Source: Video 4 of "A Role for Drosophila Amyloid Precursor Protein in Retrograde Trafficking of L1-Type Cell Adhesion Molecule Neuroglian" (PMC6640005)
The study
The authors use the giant fiber neurons of adult Drosophila, which have unusually wide axons, to ask whether APPL, the fly homolog of Amyloid Precursor Protein, has a role in axonal transport. They film labelled vesicles in axons with and without APPL.

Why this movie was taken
It is the control recording (APPLd/+, heterozygous for the APPL null allele), to be compared with APPLd null mutants. Nrg-GFP, the GFP-tagged L1-type cell adhesion molecule Neuroglian (shown in grey), is expressed in giant fibers with R68A06-Gal4 and labels vesicles and the axonal membrane. Axons were filmed by confocal microscopy in the cervical connective of an isolated nervous system from a young adult. A section of axon was photobleached before filming to reduce membrane background, so that vesicles entering it can be seen. Labels mark the soma side (left) and synapse side (right): leftward is retrograde, rightward anterograde. Stated rate 1 frame per second; 110 frames in the file; no clock or scale bar.

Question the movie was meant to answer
Do Nrg-GFP vesicles enter and cross the bleached region in control axons, in which directions, how often and how steadily?

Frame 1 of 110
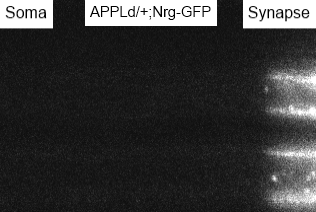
The two giant fibers run side by side through the cervical connective, carrying the fly's escape command from brain somata to synapses in the thoracic ganglia. Each axon must be supplied over that distance by motors on microtubules. In axons generally, microtubule plus ends point away from the soma, so kinesins carry cargo toward the synapse and dynein carries it back. Neuroglian, a transmembrane adhesion protein, is made in the soma, shipped in vesicles and inserted into the axonal membrane; some is later retrieved by endocytosis, so Nrg-GFP can report traffic both ways, though a single vesicle's origin is not visible.

On the unbleached synaptic side, Nrg-GFP outlines both axons as paired membrane lines, with a fainter haze between them and a few puncta inside, probably transport vesicles. One punctum sits in the lower axon just inside the bleach boundary, and a dimmer one lies right at the edge in the upper axon, perhaps about to enter retrogradely; a single frame cannot give direction. Across the bleached stretch the membrane is nearly dark and no clear vesicle is present. The axons are still there, but their fluorophores were destroyed, so bright puncta appearing there should be new arrivals, from either end.

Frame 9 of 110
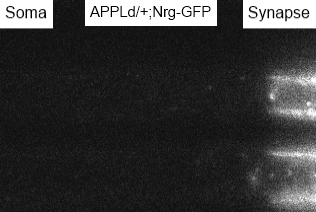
Both axons are now delivering Nrg-GFP vesicles into the bleached stretch, and all the movement I can follow is retrograde, so dynein is the probable motor. In the upper axon, the dim punctum at the edge does enter, as suspected. It moves toward the soma in nearly every frame, covering almost two axon widths in 8 s with no reversal, as expected of processive transport rather than diffusion. A fainter punctum already more than two axon widths inside also runs soma-ward between about frames 3 and 8, so some cargo had probably entered before filming began.

The lower axon's bright punctum crosses the boundary more slowly, advancing about half an axon width and slowing by the end. It also becomes dim and broad, probably by leaving the focal plane of this wide axon, though exchange with a larger organelle cannot be excluded. Fainter puncta follow behind it.

A bright punctum has just become sharp at the upper axon's boundary; its direction is unclear. No clear arrival from the soma side is visible yet. The bleached membrane stays dark, so Nrg-GFP is not visibly refilling it by lateral diffusion.

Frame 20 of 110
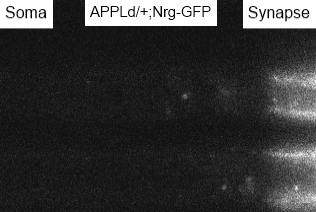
Retrograde delivery in the upper axon continues, but in runs and pauses rather than at constant speed. The bright vesicle whose direction was unclear at the boundary is now clearly retrograde: it covers about two and a half axon widths in 11 s, slowest around frames 11 to 13, then faster. Around frames 15 and 16 it pulls away from a broader, dimmer structure, which lags behind and creeps soma-ward by only about a third of an axon width in the next 5 s. A second vesicle near the membrane pauses for about 3 s, then resumes toward the soma. Such pauses would fit dynein detaching, competing with kinesin, or meeting an obstacle.

In the lower axon, the broad spot has been parked just inside the boundary since about frame 11, while a sharp vesicle appears beside it and moves toward the soma, and a smaller one approaches from the synaptic side. The parked spot may be a stationary endosome exchanging cargo, or just a crowded stopping place; fusion or budding cannot be resolved.

No clear anterograde vesicle is visible yet.

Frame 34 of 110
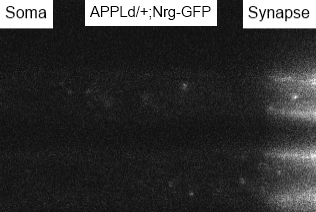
Retrograde traffic in both axons now carries Nrg-GFP vesicles deep into the bleached stretch, with the farthest faint puncta in the upper axon about three quarters of the way to the soma-side edge of view. The upper axon's blurred trailing structure is probably a slow, out-of-focus vesicle: around frame 25 a spot appears ahead of it, sharpens by frame 29 and keeps moving toward the soma. Another vesicle behind it holds still from frames 32 to 34, while a fresh one approaches on the synaptic side.

In the lower axon, the parked spot separates by frame 22. One vesicle leaves and covers just over one axon width in 12 s, while its neighbour barely creeps. That favours vesicles overlapping at a shared stopping place, though budding remains possible. Neighbouring cargoes behaving so differently suggests that pausing is set locally, perhaps by each vesicle's motors or track.

The lower axon also receives its first probable anterograde cargo: a very faint punctum enters from the soma side at frame 31 and moves synapse-ward at an even pace, about half an axon width by frame 34. Kinesin is the likely motor. In earlier giant-fiber imaging most anterograde Nrg-GFP vesicles were exceedingly faint [PMC5570280], so more may pass unseen.

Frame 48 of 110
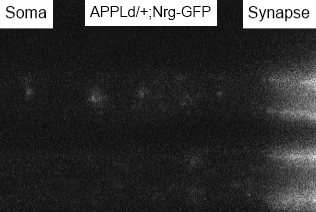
Retrograde transport in the upper axon now carries Nrg-GFP cargo almost to the soma-side edge of view, and one vesicle appears to catch another. Between frames 34 and 44 it covers nearly two and a half axon widths, speeding up in the second half while blurring from a sharp point to a broad spot. That supports reading such spots as vesicles drifting out of focus. A dimmer, slower vesicle ahead reaches the same place, and from about frame 45 only one broad spot is seen there, creeping on at less than half the earlier pace; overlap is likelier than fusion, but neither is resolved. Another vesicle, from the unbleached side, crosses the boundary, taking about 5 s for its first axon width and 9 s for roughly the next. That slowing could reflect fewer engaged dyneins or a more obstructed track.

In the lower axon, one vesicle runs about one axon width in 9 s, while another pauses near the membrane around frames 39 to 41, then advances.

A diffuse spot just inside the lower boundary shifts synapse-ward by about a quarter of an axon width, but a new arrival overlapping a parked one would look the same. I see no new convincing anterograde run.

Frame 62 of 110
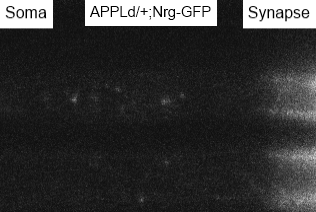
Retrograde transport continues in both axons, with the cargoes in one upper axon moving at clearly different speeds. The leading vesicle reaches the soma-side edge of view soon after frame 50. Behind it, the brightest vesicle sharpens and covers about one axon width in 9 s, while two followers cover about one and a half and two widths, closing the gaps. Another holds still for about 2 s, then runs one width in 5 s. Such variation suggests that each vesicle's own motor team or track sets its pace. Two fresh vesicles approach from the synaptic side between frames 55 and 60.

In the lower axon, one vesicle advances only about two-thirds of an axon width in 14 s, pausing midway; another moves faster along the membrane.

Between frames 58 and 59 the brightest spot gives way to two: a dim one that continues soma-ward and a brighter one about a third of an axon width nearer the synapse. Probably the brightest vesicle dims as a follower sharpens behind it, but a brief reversal as a hidden neighbour separates would look similar. No anterograde entry is evident here. The bleached stretch's soma-side end lies beyond view, so soma-derived cargo must cross unseen bleached axon first.

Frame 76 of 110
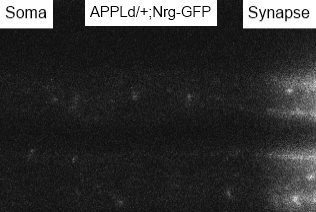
Anterograde transport is now unmistakable: in the lower axon a bright vesicle enters from the soma side around frame 69 and moves toward the synapse through frame 76, covering a bit less than one axon width. It runs for the first 3 s, nearly halts around frames 72 to 74, then moves on. Another vesicle ahead of it stays almost still over the same seconds, so axon drift cannot explain the run. A kinesin is the probable motor; the cargo may be new Neuroglian from the soma, or a vesicle that reversed outside the view. It is much brighter than the faint entry of frames 31 to 34, so soma-side arrivals are not all equally easy to see.

Retrograde transport still dominates. In the upper axon the brightest vesicle runs about one axon width in 9 s, and a follower sharpens behind it. In the lower axon, a vesicle along the far membrane advances and then appears to stop near frame 70. Unbleached cargo keeps feeding in: a bright vesicle appears on the upper axon's synaptic side, creeps for 2 s, then accelerates toward the soma, while others light up in both axons.

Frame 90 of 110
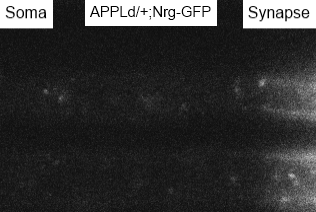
Both axons now carry Nrg-GFP vesicles in both directions, though retrograde transport still dominates. The lower axon's anterograde vesicle speeds up after frame 78, reaching the almost stationary vesicle ahead by about frame 83; both then blur, so I cannot tell whether it stops, passes or leaves focus. A fainter spot afterwards creeps soma-ward from there, possibly the stationary vesicle starting to move. In the same axon a retrograde vesicle covers about one and a half axon widths in 14 s without a clear pause, so opposite-moving cargoes share one axon, probably on kinesin and dynein.

The upper axon has its first clear anterograde arrival: a vesicle near the soma-side edge at frame 85 runs almost one axon width synapse-ward in 2 s, brightens, then nearly stalls from frames 87 to 90. A retrograde vesicle left view there about a second before it appeared, so a reversal outside view is possible. A retrograde neighbour covers its first seven seconds about three times faster than its next seven, again suggesting local control of pace.

Retrograde supply continues: one vesicle crosses the upper boundary, with another following, and a third shifts soma-ward inside the lower boundary.

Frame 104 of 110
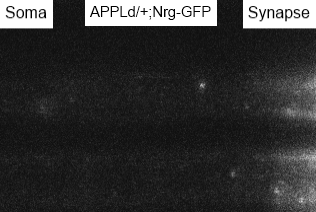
Both motor directions are active again in the upper axon, where the anterograde vesicle restarts. After its stall it covers about one axon width in 3 s, reaching and passing its slow retrograde neighbour by frame 93, then dims. A sharp spot runs on from frames 98 to 102, about one and a half widths in 4 s. Faint traces between fit one vesicle at steady speed, though a second cannot be excluded. The broad spot left near the soma-side edge is the retrograde neighbour.

Dynein-like transport still supplies most cargo, and vesicles keep their own timing. The bright boundary vesicle covers about two axon widths in 14 s, faster at the end than at the start. The dimmer one ahead stalls from about frame 95 to 99, so the gap closes. By frame 104 only one clear spot remains; overlap or loss of focus is likelier than fusion, which cannot be resolved. A third vesicle, near the membrane, barely moves until frame 97, advances, then stops again by 102. These differences point to local control rather than an axon-wide change.

In the lower axon, a vesicle crosses the boundary quickly between frames 92 and 95, then slows sharply but keeps going. Fresh cargo still arrives from the synaptic side.

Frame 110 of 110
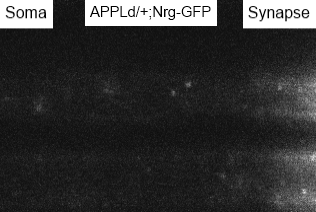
Retrograde transport still supplies both axons at the end of the recording, and the upper axon's single bright spot resolves into two vesicles. They separate from frame 106: one covers about two-thirds of an axon width by frame 110, the other about a quarter. That supports overlap at frame 104, though fission could look similar. A broad, probably out-of-focus vesicle ahead also moves soma-ward, while a small punctum just inside the boundary barely moves. The slow retrograde vesicle near the soma-side edge stays blurred, then edges soma-ward and sharpens a little. No new anterograde run is clear in these last seconds.

In the lower axon, a vesicle crosses the boundary in about 6 s, blurring as it gains on one that creeps ahead. A new arrival behind slows by frame 109.

So these control axons move Nrg-GFP vesicles into the bleached stretch repeatedly, mostly retrograde and with pauses, while a few clear anterograde runs cross in the other direction. The bias may partly reflect faint anterograde cargo, as reported for Nrg-GFP in these neurons [PMC5570280], and the longer bleached path on the soma side. APPL's role needs the mutant comparison.

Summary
Giant fibers move Neuroglian in vesicles along microtubules, probably with dynein carrying them toward the soma and kinesin toward the synapse. Bleaching left the axonal membrane dark, so bright puncta appearing there were mostly new arrivals. Retrograde vesicles entered both axons from the unbleached synaptic side within the first 8 s. By about 20 s some were pausing and restarting, and in the lower axon vesicles gathered at a stopping place just inside the boundary. By about 33 s faint cargo was deep in the bleached stretch, and soon after 50 s a leading upper-axon vesicle reached the soma-side edge of view. Neighbouring vesicles in one axon kept different speeds. Anterograde vesicles were fewer: a very faint one entered the lower axon near 30 s; a bright one entered it near 68 s and ran until about 82 s, when it met a nearly stationary vesicle; and one entered the upper axon near 84 s, stalled for about 3 s, then ran past a retrograde neighbour by 92 s. A further upper-axon run, from 97 to 101 s, was probably the same vesicle. Retrograde entry continued to the end, at 109 s. The membrane stayed nearly dark, although its bleach edge softened and a weak haze rose along the bleached axons.

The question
Partly answered. Nrg-GFP vesicles clearly enter the bleached region in control axons, mostly retrograde (frames 1 to 20, 34 to 62, 90 to 110). I followed at least ten such entries across both axons, which is not a formal count. Movement is directed but uneven, with steady runs, slow creeping and pauses of a few seconds. Anterograde traffic rests on two clear entries (lower axon, frames 69 to 83; upper axon, frames 85 to 93, probably continuing to 102) and one faint one (lower axon, frames 31 to 34). Earlier giant-fiber imaging found only about 31% of visible Nrg-GFP vesicles anterograde, most of them exceedingly faint [PMC5570280], so the bias seen here may overstate the true one. Full crossing is not shown, because the soma-side boundary lies outside the view. Loss of focus blurs counts and pauses. APPL's role requires the mutant recording.

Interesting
First, Neuroglian in the membrane exchanges little: for 109 s the bleached stretch stays far dimmer than the unbleached axon. The weak haze rises far from the edge too, so it is more likely arriving or out-of-focus vesicles than membrane spreading inward. Ankyrin anchoring could explain this: at larval motor terminals about 40% of Nrg was mobile, and about 80% without its ankyrin-binding motif [PMC3627646]. Moderate confidence, since the bleached stretch is long and focus drift or imaging bleaching could also soften the edge. Test: repeat with motif-deleted Nrg-GFP in the giant fiber, using a short bleach.

Second, both clear anterograde vesicles stop and go (frames 72 to 74 and 87 to 90), whereas almost all anterograde Nrg vesicles in earlier work kept constant speed without major stops [PMC5570280]. Halved APPL dose might contribute, or this may be chance with two vesicles. Low confidence. Test: score anterograde pauses in wild-type, heterozygous and null axons. Retrograde vesicles also slow just inside the boundary, but light damage is a weak explanation, because that study saw no difference between bleached and unbleached regions.

Third, neighbouring vesicles pause and run independently (frames 20 to 34, 90 to 104), suggesting cargo-level or track-level control. Bright, slow retrograde vesicles that change speed and a faster, steadier class were described before, and Lis1 knockdown impaired retrograde Nrg transport [PMC5570280]. Fairly confident of the behaviour, not of its cause. Test: two-colour imaging of Nrg with Rab5, Rab7 or dynein markers, plus partial dynein knockdown.

